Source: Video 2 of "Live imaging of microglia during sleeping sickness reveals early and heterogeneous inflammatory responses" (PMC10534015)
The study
The authors infect mice with Trypanosoma brucei brucei, the extracellular parasite used to model sleeping sickness, by injection into the abdomen. They image the same animals repeatedly for up to 30 days through a cranial window over the somatosensory cortex, using two-photon microscopy, to follow parasites and host immune cells.

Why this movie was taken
To look at parasites in the meningeal space of a living, lightly anaesthetised CX3CR1-GFP/+ mouse at 14 days post infection. Green is EGFP in CX3CR1-expressing immune cells (such as macrophages and microglia); red is mCherry made by the parasites (strain GVR/35). Single panel, one field 22 µm below the dura mater. The caption gives 31 frames at 1.12 s per frame (the methods say 1.12 Hz); the file has more distinct frames than that, so exact timing is unsure. No clock is printed. Scale bar 40 µm.

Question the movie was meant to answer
What do the parasites look like and do in the meningeal space over a short recording, and where are they relative to the green cells?

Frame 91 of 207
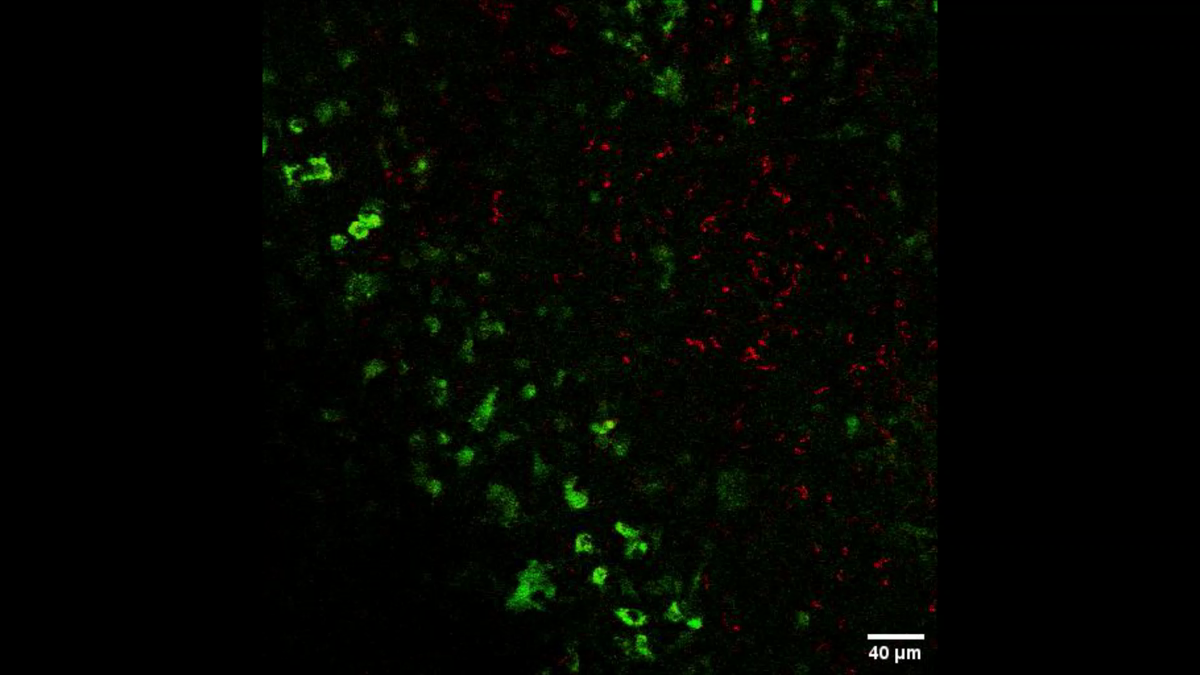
The meninges here hold two populations: Trypanosoma brucei, which makes mCherry, and host immune cells that express EGFP from the CX3CR1 locus, mainly macrophages and monocytes at this depth, with microglia in the cortex below. T. brucei lives outside host cells and swims with a flagellum attached along its body, whose beating bends the whole cell. In other work, border macrophages survey this fluid- and collagen-filled space, and infection draws in more myeloid cells. The recording tests whether parasites this close to the brain are active, and whether host cells engage them.

At day 14 the parasites are already established in large numbers. Dozens of short, bent or comma-shaped bodies lie scattered as individuals and small groups. Many look shorter than a full trypanosome (roughly 20 µm), probably because the thin optical section cuts through them. Most EGFP cells are rounded or irregular, without the fine branches of resting microglia, which fits meningeal macrophages or recruited monocytes.

The two populations are largely separate: parasites are densest where EGFP cells are sparse, with only occasional overlap. This could reflect different tissue compartments, or a flat plane crossing curved meninges, rather than avoidance. One frame cannot show swimming or whether parasites are outside vessels.

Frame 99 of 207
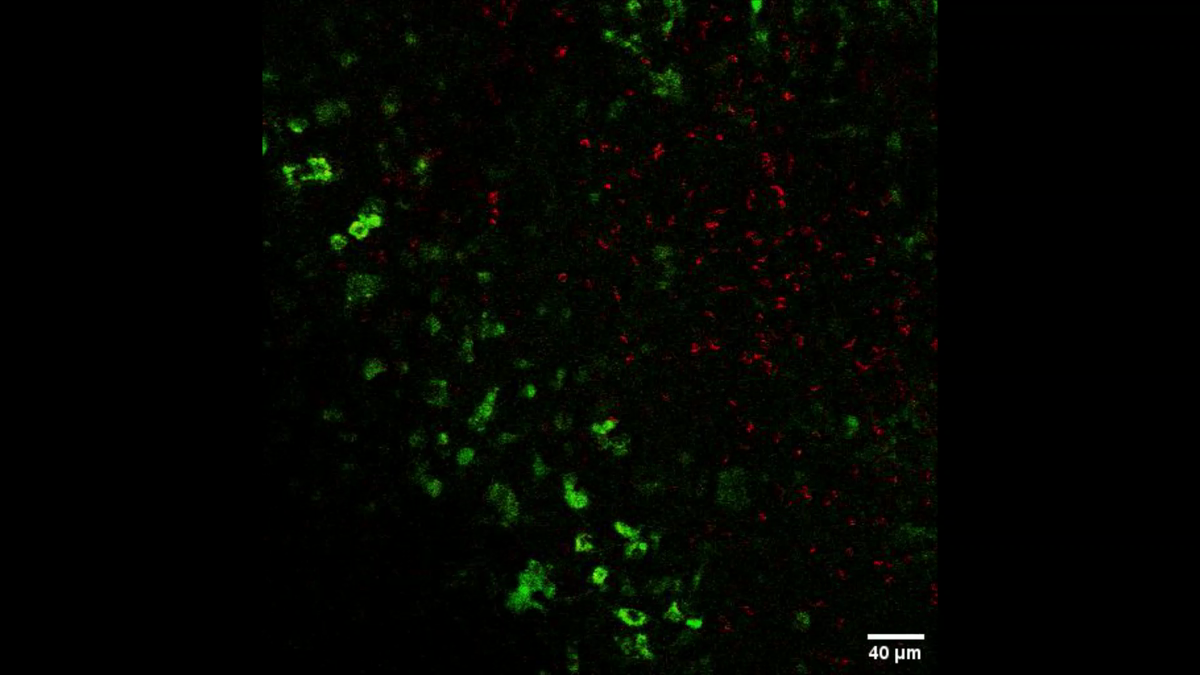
The parasites are alive and moving: over two scans, about 2.2 s at the caption's rate, almost every mCherry body has changed shape or place, while the EGFP cells beside them keep their positions. Tissue drift would have carried both populations together, so this motion belongs to the trypanosomes, most likely driven by flagellar beating.

Much of it looks like wriggling near one spot. In the dense parasite zone, one body goes from a slanted streak to a hook without leaving its site, and several small groups persist as their members rearrange. Other bodies appear or vanish, probably by swimming through the thin optical plane. Many can be matched from one scan to the next because they shift only a few micrometres, but crowded ones cannot. The population neither streams in one direction nor disperses, which argues against carriage in flowing blood and fits parasites in extravascular meningeal space.

mCherry stays against one EGFP cell bordering this zone throughout; this could be contact, uptake or simple overlap in depth. No EGFP cell visibly moves toward a parasite.

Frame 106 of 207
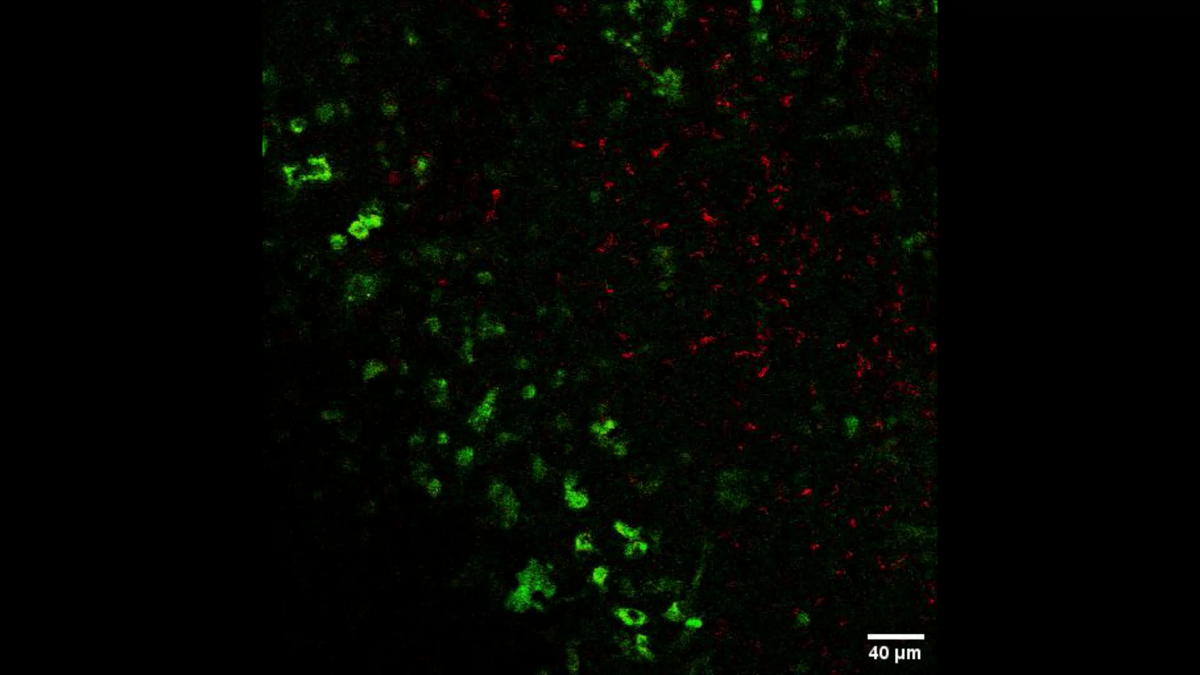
The trypanosomes keep writhing but stay in much the same places, so their flagella seem to be bending their bodies more than carrying them away. In the dense zone, an arched parasite, or perhaps two end to end, keeps its curve at first and then breaks into a jagged outline at nearly the same site. A nearby group also holds its site while its outline is redrawn. In other work, freely swimming T. brucei covers several micrometres or more per second. Staying put could therefore mean tumbling, or being hemmed in by meningeal collagen, though one parasite replacing another would look similar.

The EGFP cells hold their positions and broad shapes, and none visibly extends toward a parasite; macrophage migration would usually be too slow to show in so short a time. The mCherry against the EGFP cell bordering the dense zone is now weaker, which favours passing contact or overlap in depth over stable uptake, without settling it.

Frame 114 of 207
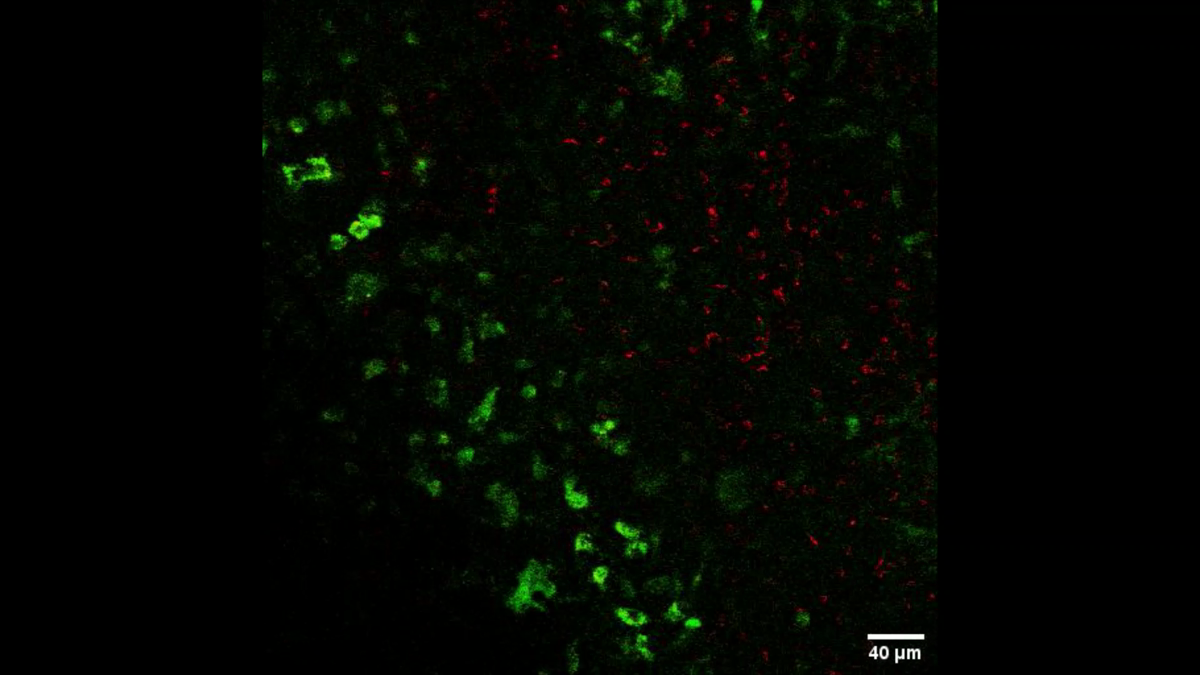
The trypanosomes go on beating vigorously within small territories, and one isolated pair makes local writhing more convincing than replacement by neighbours. These two mCherry bodies (or two parts of one bent parasite in the plane) lie outside the dense zone with few others nearby. They change from a bright spot with a fainter one below, through a more continuous streak, to a short string of spots, all within about a body length.

In the dense zone, a slanted streak breaks up and a hook appears at its site, while the jagged group beside it is redrawn as a bracket-shaped row. Repeated bending without net travel fits parasites that tumble or are held by matrix or neighbours, though this movie does not show what restrains them.

At the EGFP cell bordering the dense zone, mCherry brightens at the edge and then fades again within about 2 s, as if a parasite there were beating in and out of the plane. Almost all EGFP cells stay put, and slight changes in their outlines could be small depth shifts. No mCherry visibly builds up inside them, so nothing here shows parasite uptake.

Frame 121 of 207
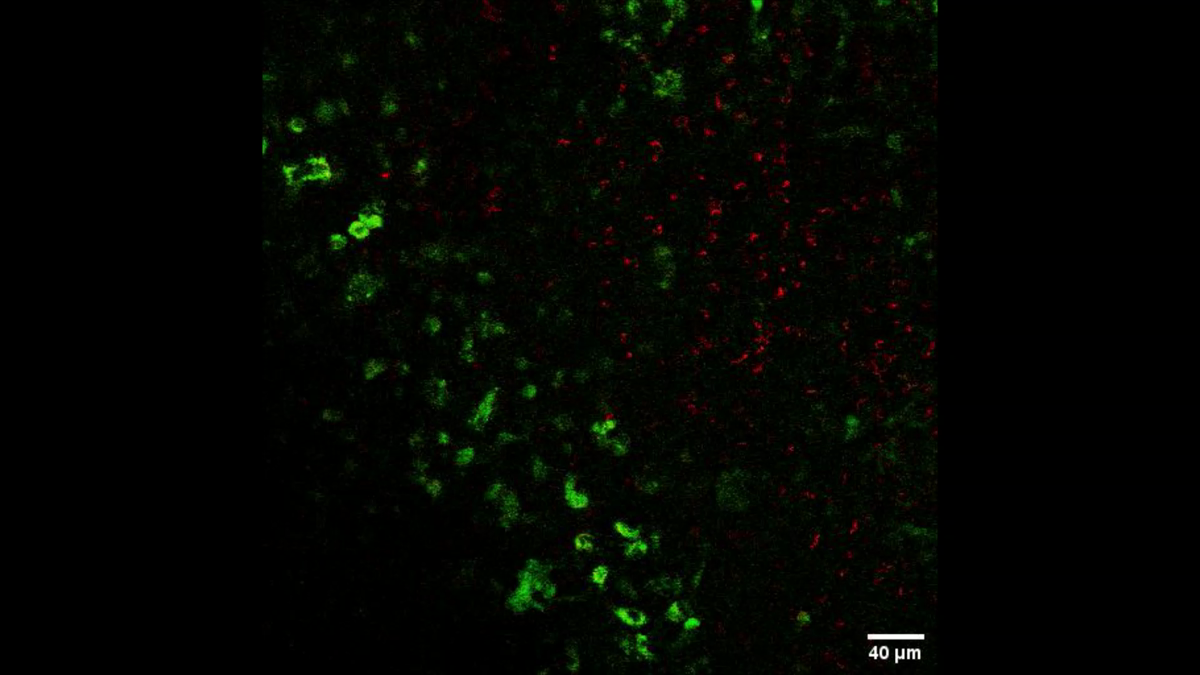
The trypanosomes keep flexing at the same sites, and the isolated pair strengthens the case for local writhing: its mCherry pulls together into one short upright streak, then spreads again into two ragged patches, still within about a body length. In the dense zone, the arched body flattens and breaks into faint fragments, while the bracket-shaped group becomes a string and then a slanted row. The jagged outlines noted earlier may partly reflect bodies beating while the laser scans them line by line, so they show rapid motion better than true shape.

At the EGFP cell bordering the dense zone, one of a small cluster, a clear mCherry body is back on the same side of the cell where it had faded. The cluster's cells do not shift or reach out, so a parasite that lingers beside them, or a replacement, probably swam or bent back into the plane. This could be repeated contact or overlap in depth; the return does not show capture. Another lone parasite remains among EGFP cells far from the dense zone, so the separation is incomplete.

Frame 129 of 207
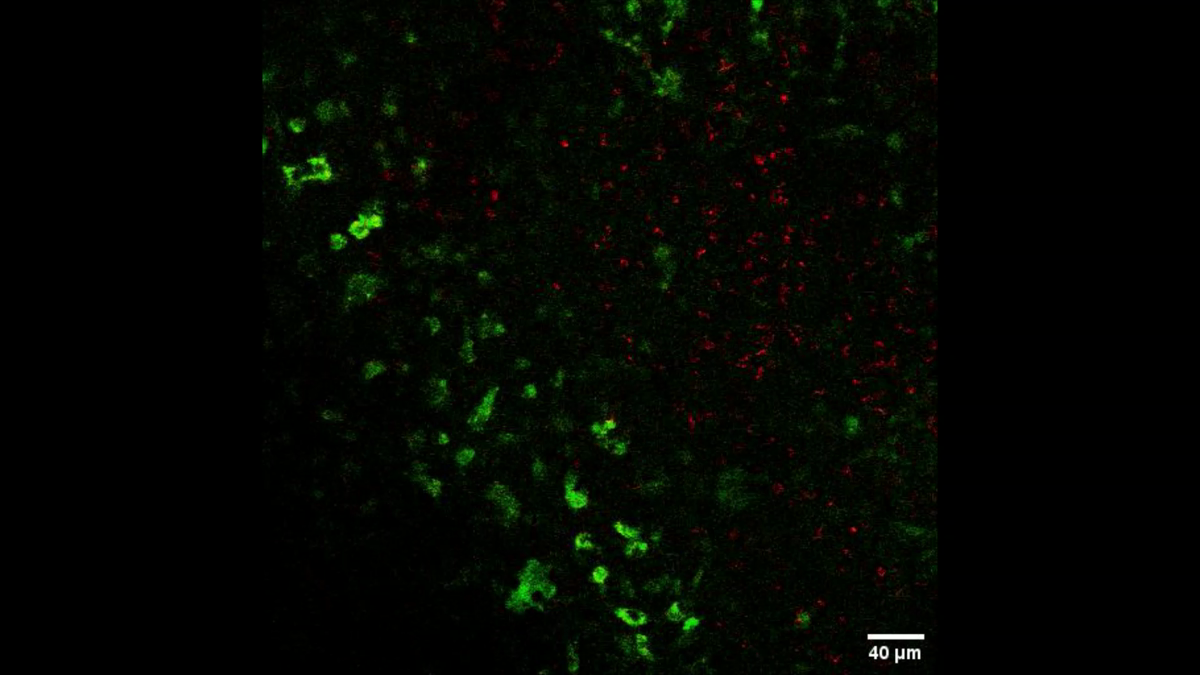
The trypanosomes keep bending in place, and their fragmented look now seems partly to come from one body crossing the thin optical plane at several points. Near the edge of the field, two separate mCherry spots are replaced by one slanted streak about 16 µm long, close to a whole parasite, as if a bent cell had straightened into the plane. In the dense zone, a compact body opens into a bright crescent and then breaks into fainter pieces at the same site. The isolated pair returns to a bright spot with a fainter one below, an arrangement it showed earlier, which fits repeated flexing rather than travel.

The lone parasite among distant EGFP cells fades to a diffuse patch, probably by leaving focus. mCherry remains against the small EGFP cluster, so contact may last longer than a passing touch, though overlap in depth is still possible. At a small solitary EGFP cell, another parasite overlaps the body and then lies along one flank, more as if it were moving over the cell than being taken in.

Most EGFP cells hold their places, but one small, compact cell has crept about 3 µm since the recording began and is turning its long axis. This is smooth and its neighbour does not share it, so the cell is crawling, probably a monocyte or other motile leukocyte. It does not visibly engage a parasite.

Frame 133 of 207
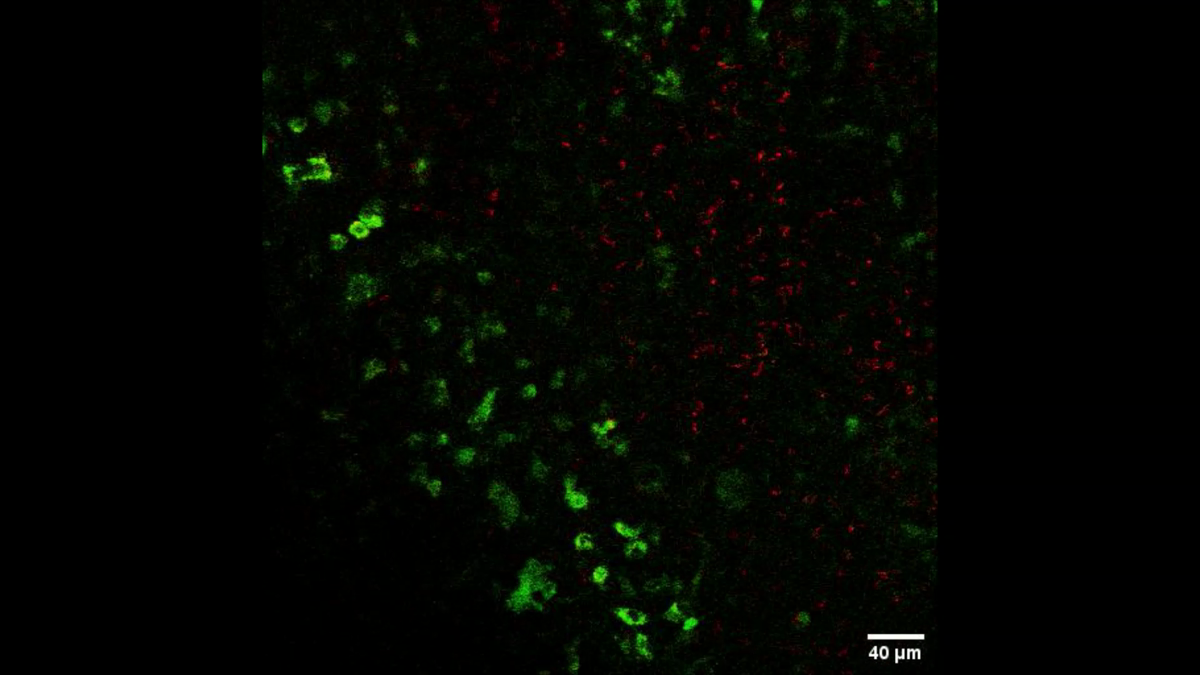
The trypanosomes go on beating within small territories, and several now lie more fully along the optical plane. In the dense zone, a compact patch becomes a slanted streak close to the length of a whole parasite. Below that zone, a ragged upright body breaks into a short string of spots within about a body length, which again fits bending through the plane. The isolated pair barely changes.

Parasites beside EGFP cells dim or brighten without leaving. At the small solitary EGFP cell, mCherry weakens but stays on the same flank, as expected if a parasite bent partly out of the plane. At the small EGFP cluster it persists and overlaps the cell's edge, so longer contact or early uptake remains possible, but so does overlap in depth.

Far from the dense zone, the lone parasite's diffuse patch has almost gone and a thin streak lies against another EGFP cell; this may be a different parasite. Nearly all EGFP cells stay put. One of them now shows a clearer dark centre, probably a small depth shift rather than a response.

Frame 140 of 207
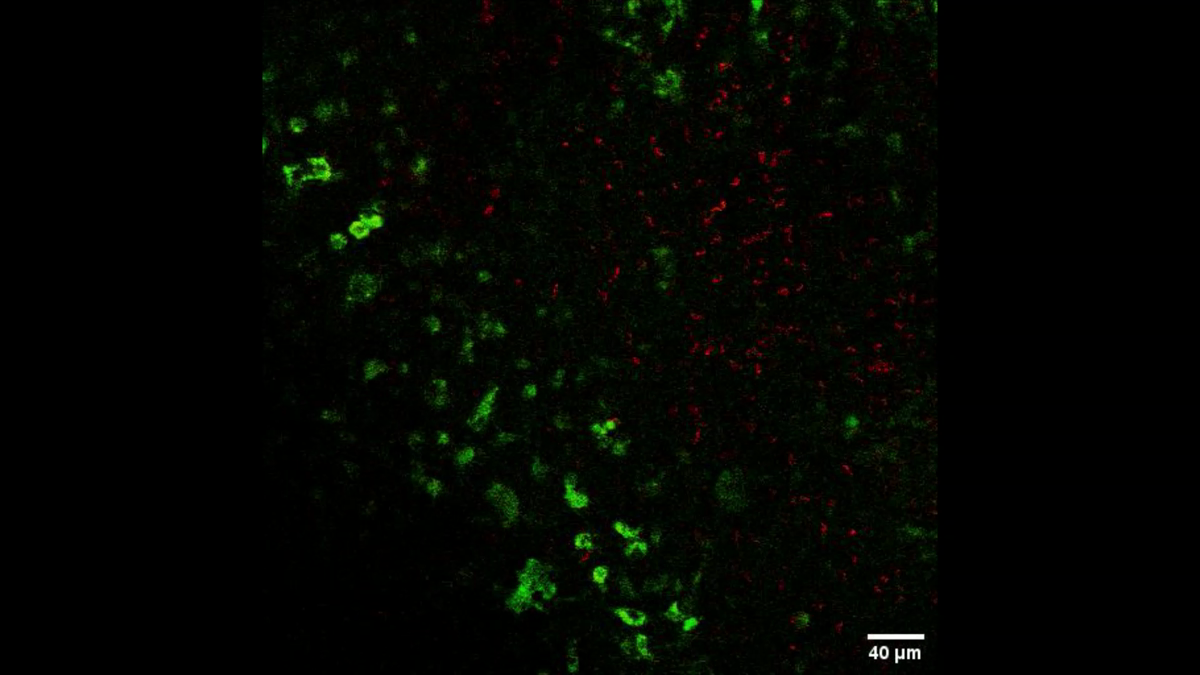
The trypanosomes keep bending within small territories, and the dense zone again shows a body being broken up and re-formed at one site. A slanted streak there scatters into a ragged patch, then returns as a bright, sinuous streak, as expected if one flexing cell tips out of the optical plane and back. Nearby, a jagged row about 19 µm long appears where there were only faint fragments, probably a parasite now lying nearly full length in the plane. The isolated pair barely changes.

Not every parasite stays at its site. One emerges beside the lower of two rounded EGFP cells and moves toward the upper one, covering about 13 µm in 2.2 s. That is real travel, though slow beside a freely swimming trypanosome, which can cover tens of micrometres per second in blood (PMC4752354). Neither EGFP cell moves after it.

At the small EGFP cluster, mCherry persists but weakens and now sits at the cell's outer edge rather than over it. That favours a parasite moving beside the cell over early uptake, though depth overlap still cannot be excluded. The thin streak beside the distant EGFP cell has almost gone. These encounters seem to come from parasite movement rather than pursuit by host cells.

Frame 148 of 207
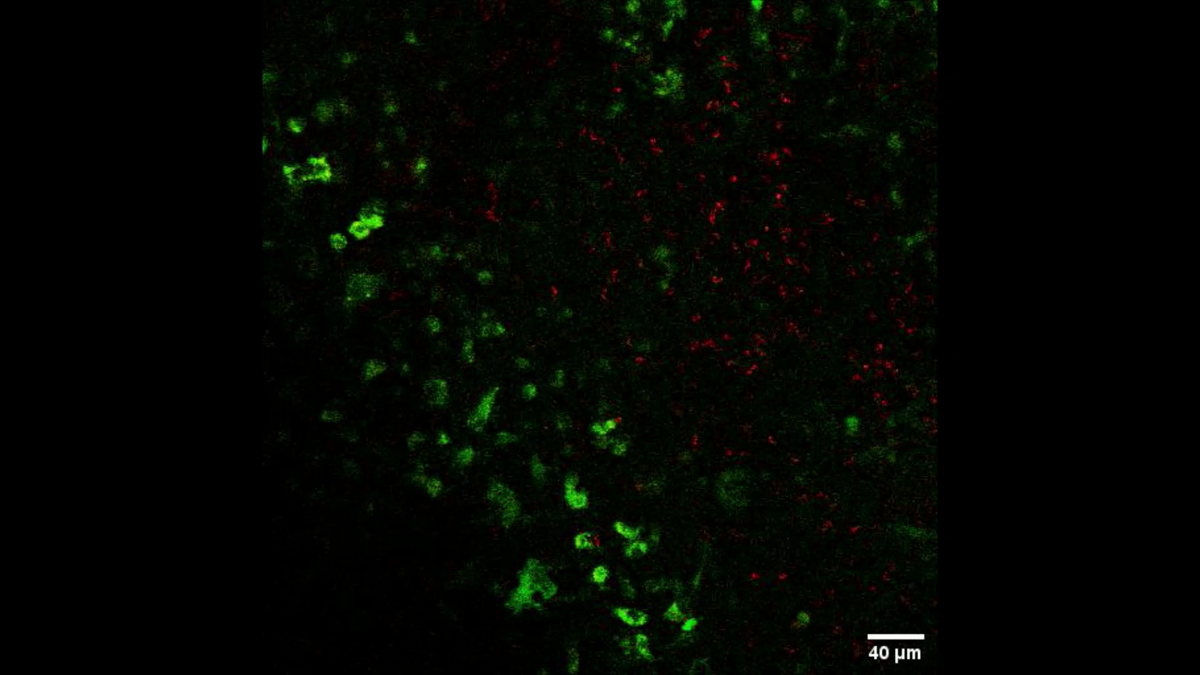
The trypanosomes keep beating near their sites, while one goes on travelling along the side of an EGFP cell. The parasite between two rounded EGFP cells moves, through an intermediate position, to the flank of the upper cell, roughly 10-15 µm away in about 2.2 s. Its steps keep the same heading as before, so swimming explains it better than bending. The EGFP cell neither moves nor wraps around it, which favours a passing encounter over capture.

The isolated pair merges into a nearly continuous upright string about 24 µm long with a hooked lower end. Two separate bodies were there one scan earlier, and the string is longer than one trypanosome, so two parasites end to end are more likely than one bent cell. In the dense zone, the sinuous streak folds into a compact hook and then a shorter, more upright body at the same site, while the long jagged row breaks into scattered spots.

At the small EGFP cluster, mCherry shifts a little along the outer edge without building up inside, so a parasite moving over the cell's surface, or depth overlap, remains more likely than uptake.

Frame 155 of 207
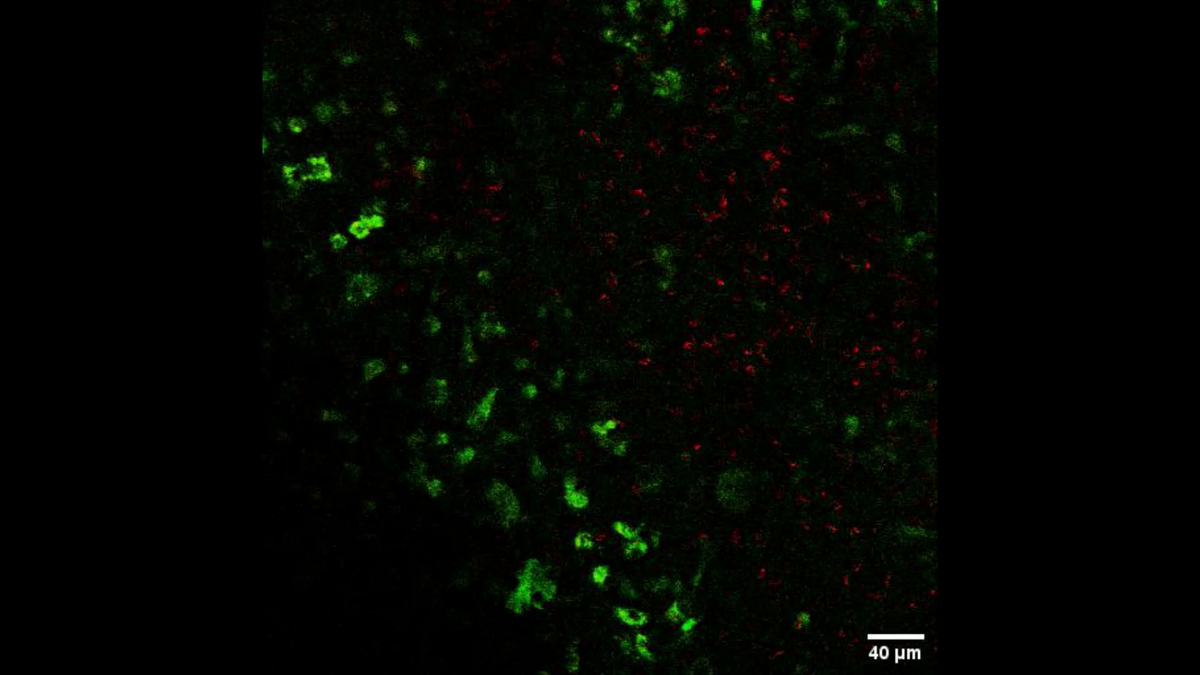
The trypanosomes keep flexing near their sites, and those beside EGFP cells move along the cells rather than into them. At the small EGFP cluster, the mCherry becomes a thin arc and then a dim spot farther round the cell's edge, with none building up inside. This argues further against uptake: the parasite is probably sliding over the surface as it bends partly out of the plane. The parasite that had shifted to a rounded EGFP cell's flank also weakens to a faint patch slightly away from it. At the small solitary EGFP cell, mCherry seen there for several notes shifts farther round the flank. It also becomes clearer against a distant EGFP cell, which could be contact or overlap in depth. These host cells hold their places; only the small crawling EGFP cell continues, now nearly 5 µm from its start.

In the dense zone, a compact upright body flattens into a shallow curve, then forms an L-shape at the same site, while a neighbouring group spreads and contracts.

The isolated upright string separates into two short crosswise pieces about 19 µm apart, as expected of two parasites rather than one bent cell.

